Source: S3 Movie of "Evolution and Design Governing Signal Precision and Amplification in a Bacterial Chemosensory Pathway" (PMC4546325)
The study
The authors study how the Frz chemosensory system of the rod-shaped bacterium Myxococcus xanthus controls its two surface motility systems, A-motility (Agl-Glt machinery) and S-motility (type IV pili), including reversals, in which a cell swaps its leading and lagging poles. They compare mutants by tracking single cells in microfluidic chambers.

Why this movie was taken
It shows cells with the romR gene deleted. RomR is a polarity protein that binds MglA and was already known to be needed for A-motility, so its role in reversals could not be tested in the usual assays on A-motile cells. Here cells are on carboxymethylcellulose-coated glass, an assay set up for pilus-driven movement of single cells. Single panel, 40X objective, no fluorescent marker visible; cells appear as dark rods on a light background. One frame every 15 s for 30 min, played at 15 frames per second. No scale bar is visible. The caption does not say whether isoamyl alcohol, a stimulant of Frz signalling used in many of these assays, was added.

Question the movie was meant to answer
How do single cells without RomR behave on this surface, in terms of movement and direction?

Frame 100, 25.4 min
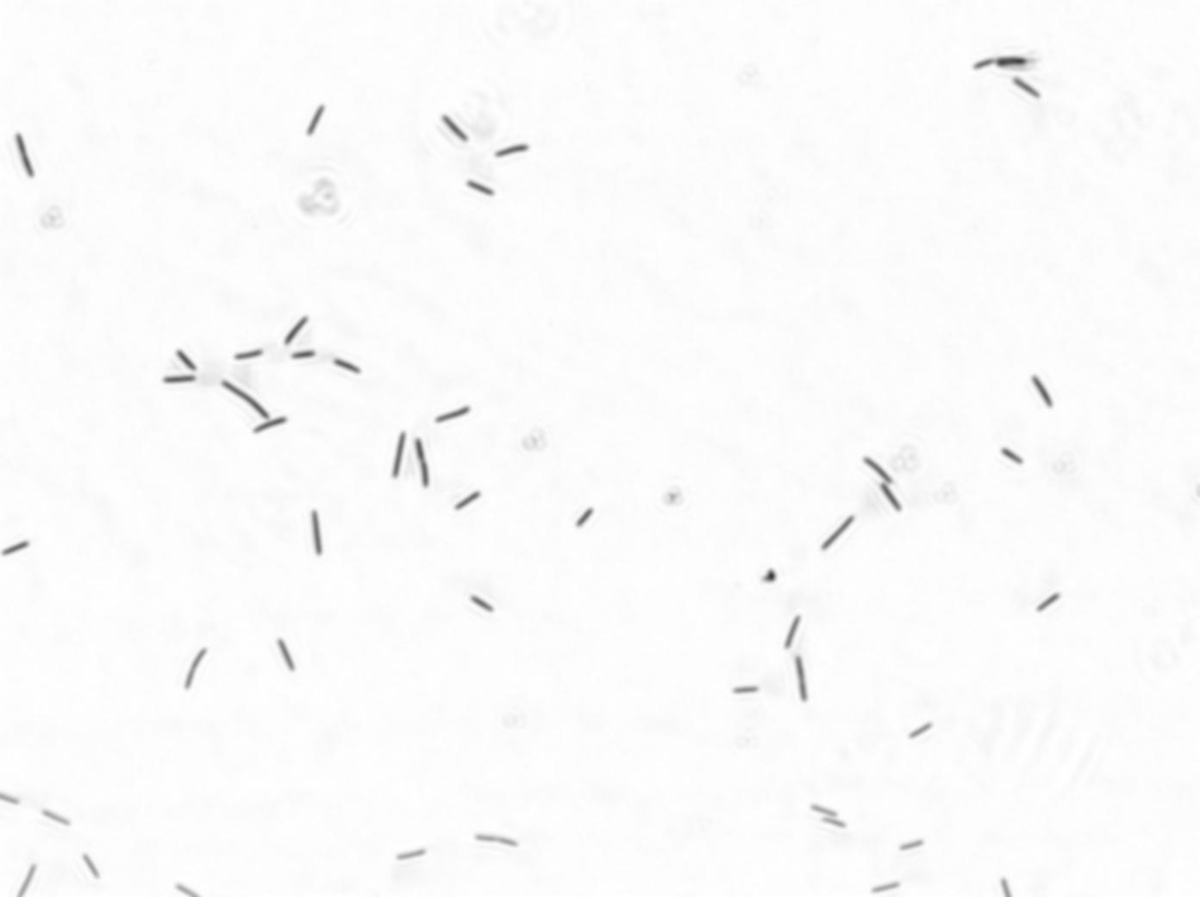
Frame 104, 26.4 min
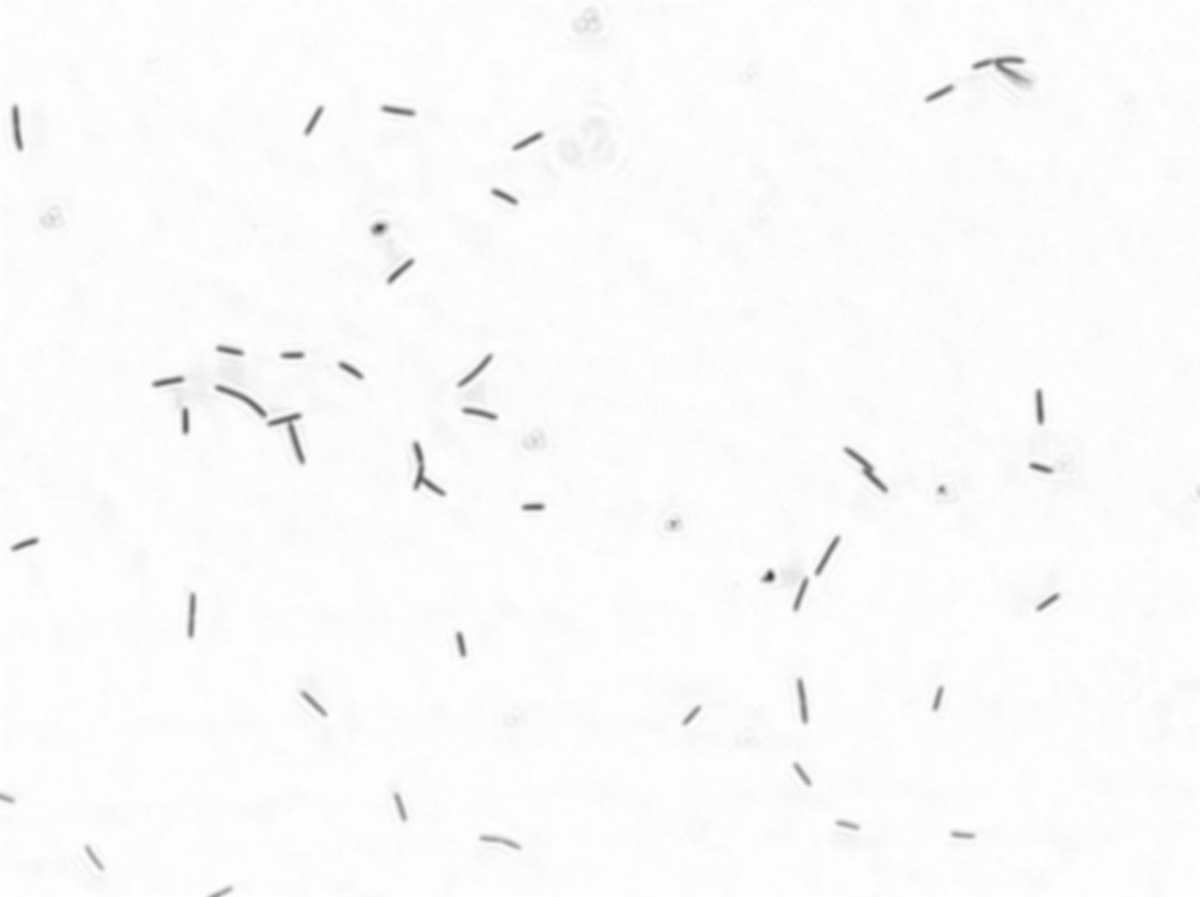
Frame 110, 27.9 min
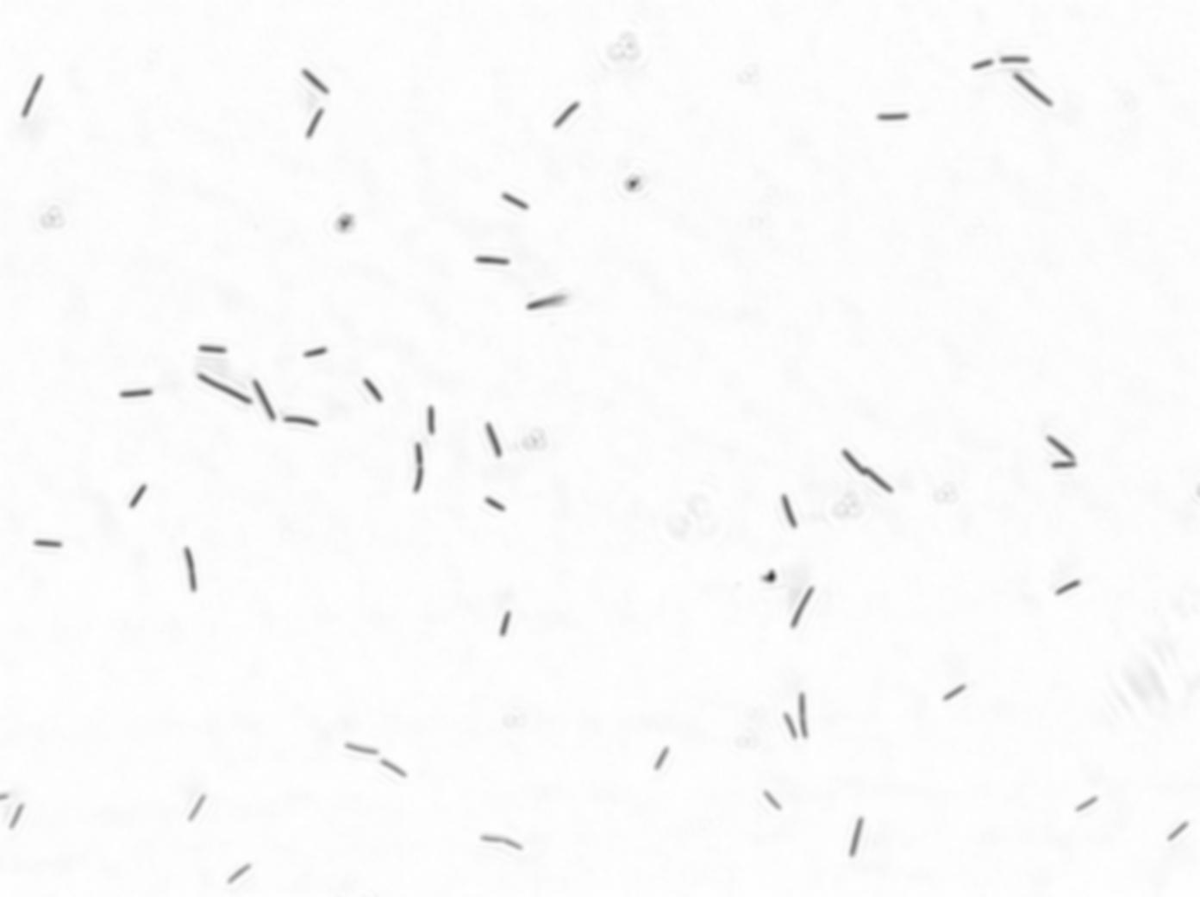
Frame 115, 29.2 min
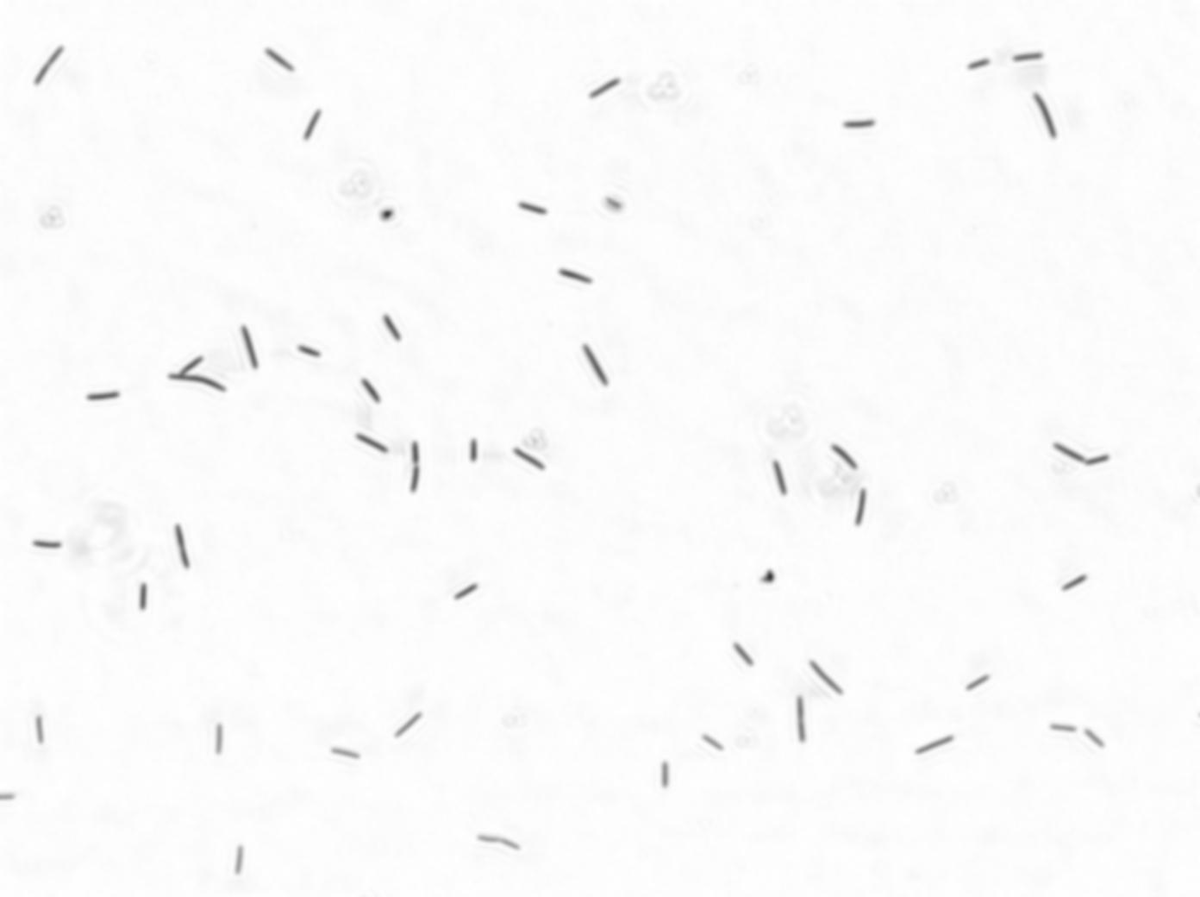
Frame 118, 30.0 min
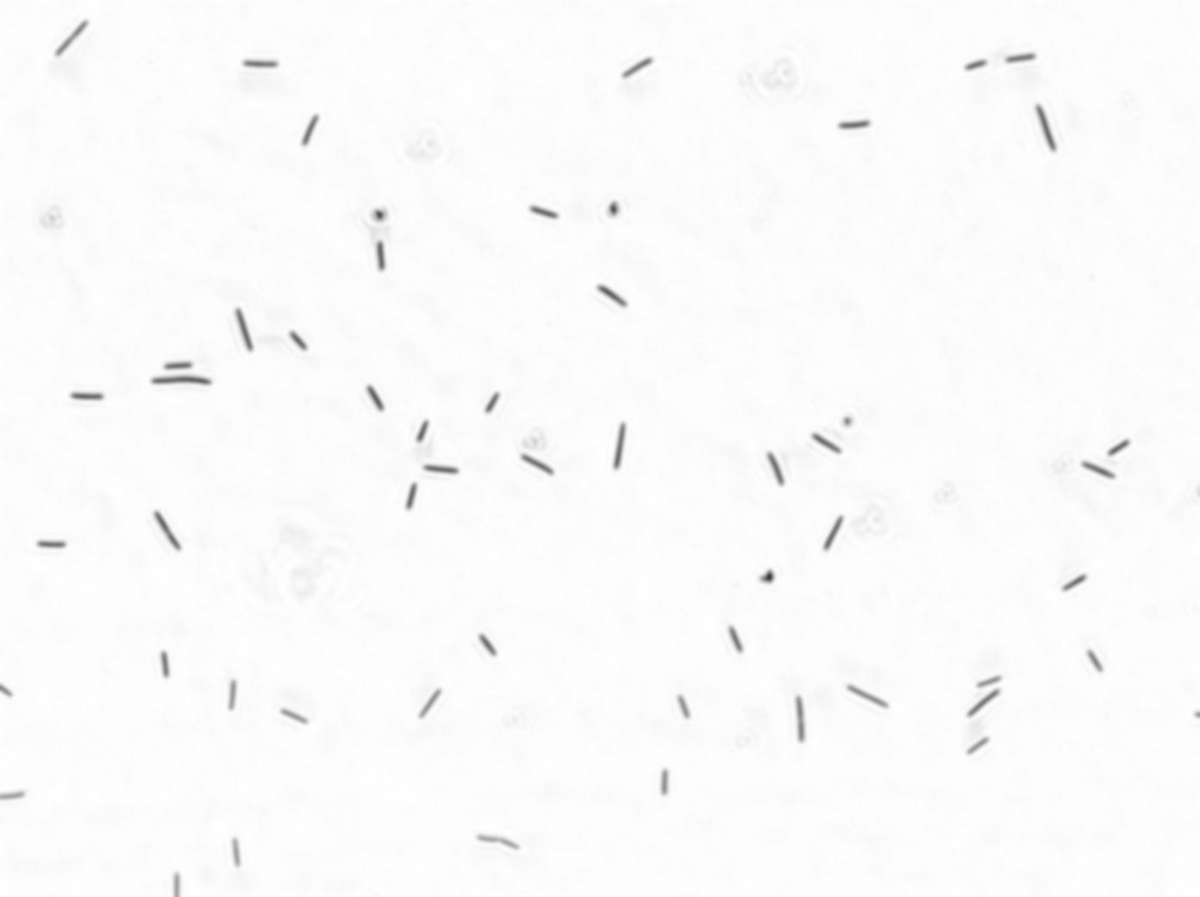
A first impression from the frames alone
One cell appears to circle in the same sense for over a full turn inside about one body length. The notes reported separate turns of about 130°, 130° and 80°. In the sheets these seem to belong to one cell that turns the same way throughout: its heading passes in order through every quadrant and round again between about 24.6 and 30 min, and it stays near its starting place. Random off-axis pilus pulls should alternate sides and give wandering, so a sustained sense is unexplained. Inference: pili or adhesion may be fixed off-centre at the leading pole, the body may be curved, or the lagging pole may be partly anchored. If reversals normally break such loops, losing RomR would expose them. Identity between sampled frames is likely but not certain.

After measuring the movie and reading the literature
A cell that does not reverse circles both ways
One short Myxococcus cell lacking RomR circled clockwise and then, with the same end still in front, counter-clockwise for about two turns; only two or three short cells in the movie did anything similar.

What could not be tested comes first. No movie of a non-reversing strain that keeps RomR was available, the romR movie's IAA status is unstated, each strain has one movie, and pili were not imaged. Cause is therefore inferred.

The reader saw one short cell circling. It is real: one cell, followed in every frame from 89 to 120, turned counter-clockwise by 808° net out of 841° total. One ambiguous step could lower this to about 628°. The same end led in 28 of 28 moving steps, and the cell's centre went round an orbit with a radius of 0.9 cell length, wider than the reader said. The front pole swung into the turn while the rear hardly slipped sideways. This is driving, not passive pivoting.

Before this, the same cell had circled clockwise by about 500° and changed sense without changing its front end. That argues against a permanent curve or a fixed off-centre pilus site. The movie shows no preferred sense.

How common is it? Full net turns occur in 4 of 100 romR track segments, from two or three cells, and in 0 of 172 control tracks. By cells the difference is borderline or absent (Fisher p 0.049 for three, 0.13 for two). Half-turns are equally common in all strains (11/100, 8/98, 9/74), and one aglQ track spanned 364°.

A further test clarified this. Turning per cell length travelled is about the same in all three strains. Between reversals, turn sense persists equally (67, 69 and 66%). Across a flip in direction it falls to 57% in aglQ and 54% in wild type, near chance; the windows overlap, so this is suggestive. RomR cells simply go longer without a flip, a median of 31.5 frames against 10 and 14. Long runs let ordinary turn memory add up: 9 of 62 romR runs reached half a turn, against 1 of 62 control runs.

So the reader's guess that reversals break loops is supported in a modest form, and a special effect of RomR on steering is not. The reader's cell still turned more steadily than pooled memory predicts (p about 1e-5), though stronger memory in that one cell would give about 0.01, and it was chosen because it stood out.

The paper gives speed and reversal counts for romR (frz-on romR) and, in what I read, nothing on turn sense. The nearest paper opened measures directional persistence of single pilus-driven Myxococcus cells. What remains new is two-way circling with one leading pole, and the hint that reversal resets turn sense. The literature search was limited to open papers.

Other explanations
1. This cell has unusually strong turn memory or a transient one-sided pull, beyond the shared memory (20%). For: resampling from other cells never reaches it. Against: one cell, chosen after the fact; stronger persistence alone gives p about 0.01.

2. RomR loss itself alters the pilus site or its steering (8%). Not tested without frzE. Against: turning per length travelled and same-sense fraction match the controls.

3. Fixed off-centre pilus or adhesion site, or permanent body curve (4%). Against: sense flipped with the same pole leading. A roll about the long axis or a moving site would survive. Bend is under a pixel, about 370 px radius against a 25 px orbit. Its sign changed with the turn sense in this cell and correlates weakly with turning in the population (rho +0.22, p 1e-12), but with opposite sign in this cell (-0.24 to -0.31, not significant); it may be optical.

4. Surface cues such as own trail or a sticky deposit (6%). For: loops return near their start. Against: radii differ, no object seen at the centre. Not excluded.

5. Tethered pivoting, Brownian motion or flow, or a swap of cells (about 2%). Against: front-led travel and secure identity. Some control cells may pivot in place: one WT track turned 249° over only 17 px.

A drifting particle lay near the cell at frames 68-73, when the sense changed, and a long cell touched it at 87-89; one case, cause unknown.

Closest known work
Nearest opened: PMC4731782 (passages). Single M. xanthus cells driven by pili in methylcellulose; directional persistence, off-axis motion and tethering depend on EPS. Same motor and single-cell setting. Left as new: signed turning, closed loops in either sense with one leading pole, and loss of turn sense across reversals.

PMC5385500 (passages): P. aeruginosa pilus model with slow persistent motion and slingshot turns; gives plausible mechanics, no sustained circling in the passages read.

PMC4550276 (passages): simulated non-reversing, trail-following M. xanthus form circular aggregates; multicellular, not single cells.

PMC10519157 (passages): P. aeruginosa pilH mutants twitch forward without reversing; no looping in the passages read.

PMC11125545 and PMC3441718: opened, no match to the words searched.

Not opened: PMC8651087 (reversal suppression and group behaviour), PMC12956854 (right-handed gliding filaments).

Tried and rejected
Cell swap, stage drift and independent random-sign turning: rejected for the reader's cell. Shared handedness: no sign of it; mean step -0.1° over 3,929 steps, 44 tracks net positive and 56 negative. Body curve as geometric steering: too small.

Came out against a strong romR effect: per-frame turning is 5.1° romR, 5.1° aglQ, 6.2° WT; lag-1 sign agreement is 0.66, 0.73, 0.65; range of 180° or more does not differ; coherent turns of 218-249° occur in WT within 18-19 frames; one aglQ track spans 364°. The 20-frame window contrast (over 180°: 5.0%, 0.9%, 0.3%) uses overlapping windows from few tracks.

Length: all 4 looping segments are below 30 px (4 of 29, against 0 of 71 longer), but median turning does not fall evenly with length (7.2, 7.9, 4.3, 5.6, 1.6° per frame by rising length). Short mobile tracks over 180° in 20 frames: romR 6 of 13, controls 0 of 14; the WT movie is coarse (cells about 15 px), so its angles are noisier.

